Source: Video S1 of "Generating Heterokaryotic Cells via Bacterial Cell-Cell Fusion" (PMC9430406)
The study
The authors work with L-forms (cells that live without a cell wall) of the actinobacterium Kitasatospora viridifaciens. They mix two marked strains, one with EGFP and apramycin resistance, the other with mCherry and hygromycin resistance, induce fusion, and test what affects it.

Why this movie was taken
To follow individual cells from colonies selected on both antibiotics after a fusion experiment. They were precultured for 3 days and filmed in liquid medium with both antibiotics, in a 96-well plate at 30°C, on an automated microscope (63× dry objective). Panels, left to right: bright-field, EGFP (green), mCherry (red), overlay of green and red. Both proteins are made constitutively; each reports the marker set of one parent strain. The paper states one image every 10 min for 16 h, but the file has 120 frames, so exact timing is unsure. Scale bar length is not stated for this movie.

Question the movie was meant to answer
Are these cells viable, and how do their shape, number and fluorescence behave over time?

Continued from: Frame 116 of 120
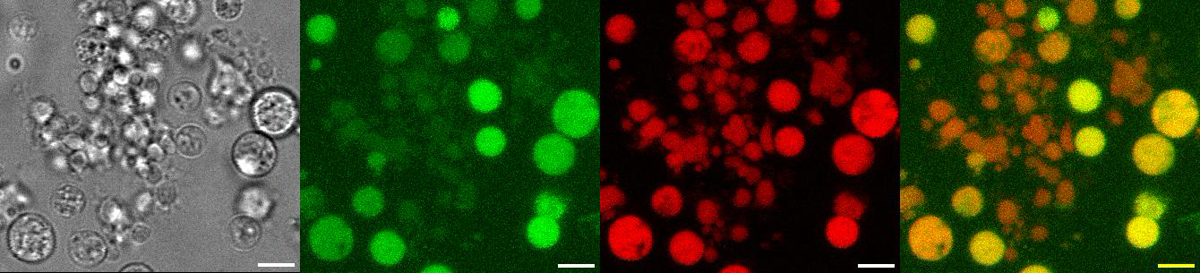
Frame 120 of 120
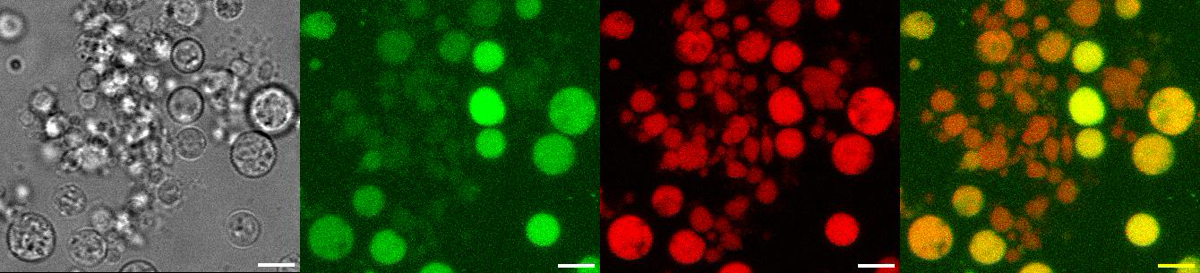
The ragged upper-right L-form is still remodelling its membrane as the movie ends. Its star-shaped, mCherry-positive body fills out into a blocky mass, breaks into several lobes, then becomes a compact body with a small round lobe at its upper edge. Over so few frames, these reversals suggest spare membrane is being redistributed. Several small bodies now lie between it and the right-hand spheres; they may be shed pieces, but they shift every frame, so local origin is unproven.

A larger, EGFP-brighter sphere joins the touching central pair. The original cells keep their volumes, so this is arrival, not division, and three separate outlines show no fusion. An EGFP-rich cell lacking clear mCherry touches a dim double-positive neighbour near the top and leaves without raising its EGFP.

The movie thus shows intact membranes, lasting mCherry, active deformation and real increase under both antibiotics: ragged cells enlarged, divided into sealed bodies, and the patch they formed holds nearly three times the mCherry it held around frame 22. That makes many of these cells metabolically active and able to proliferate. Whether every small body carries chromosomes and could found a lineage remains untested.

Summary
These L-forms lack a cell wall, so membrane area, volume and tension set their shape. Elsewhere, excess membrane synthesis lets L-forms proliferate without FtsZ [PMC5390494]. This movie shows growth, deformation and division, but not what drives them. At 10 min per frame (16 h in total would mean about 8 min):

- Frames 1–20 (0–3.2 h): most number changes are drift. Two right-hand resident spheres hold their size, a dim oval cell swells, and a few ragged cells bleb or extend tails.
- Frames 21–41 (3.3–6.7 h): a ragged central cell buds off a small round body (frame 26), and the swollen oval cell becomes star-shaped and breaks into beads containing EGFP and mCherry.
- Frames 42–71 (6.8–11.7 h): a small resident sphere, followed from frame 1, enlarges and splits into a string of bodies (frames 57–66). Central mCherry and mCherry-filled area keep rising.
- Frames 72–120 (11.8–19.8 h): the bodies separate, deform and keep gaining mCherry until about frame 100, then level off. EGFP falls relative to mCherry.

Repeated contacts, including the bright central pair, produce no visible fusion. The fusion that created these double-marked cells happened before filming.

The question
Largely answered: many of these cells are alive and proliferating under both antibiotics. In the central patch, bodies rise from about 14 to about 33 and total mCherry nearly triples between frames 22 and 117, while mCherry brightness per area stays similar. Fragmentation alone would share out existing protein, swelling would dilute it, and bleaching would lower it, so new protein was probably made. Settling into focus or drift may add a part. The ragged upper-right cell also gains mCherry rather than decaying.

Shape: most spheres stay round, while ragged cells deform and divide. Growth is uneven. The dim lower-left sphere widens by about a fifth and the large one below it by about a tenth, whereas the right-hand and lower-right spheres do not grow. Number: drift prevents a reliable count of the whole field. Fluorescence: most cells keep both reporters and mCherry is stable, EGFP is not, and a few cells show no clear mCherry (frames 11 and 34). Still unproven are chromosome inheritance by each small body and its ability to found a lineage.

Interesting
1. EGFP is diluted while mCherry is replaced. In the central patch, total EGFP ends about a third lower although total mCherry nearly triples. Exposure alone is insufficient: the large lower-left sphere arrived later than the right-hand sphere, grew, and lost about half its EGFP, while the right-hand sphere did not grow and lost about a third. Even so, a tiny sphere that never grew also faded, so bleaching or another loss contributes. Acidification, weaker EGFP expression or marker loss are alternatives, and the lower-right sphere is too close to detector saturation to judge. A second movie of the paper shows the same shift in one expanding clump. Confidence in the difference is high, in its cause low. Test with unilluminated controls, a pH sensor, and marker PCR.

2. EGFP-positive cells without clear mCherry persist under double selection, in place for up to three consecutive frames (33–35). They may be unfused survivors, perhaps protected by resistant neighbours, or fusion descendants that lost or silenced a marker. In another polyploid bacterium, random chromosome partitioning turns cells carrying two markers into cells with one when selection is absent [PMC6469415]. Confidence in the imbalance is high, in its origin low. Sort and genotype the cells, and challenge them separately with hygromycin.

3. Growth and division are uncoupled. Some smooth spheres gain a quarter or more in volume without dividing, while cells that become angular or ragged divide. Membrane area relative to volume may decide which cells divide. Confidence in the pattern is moderate, in the mechanism low. Trap cells to prevent drift, label membrane and DNA, inhibit lipid synthesis and vary osmolarity, then track which DNA-containing bodies regrow.

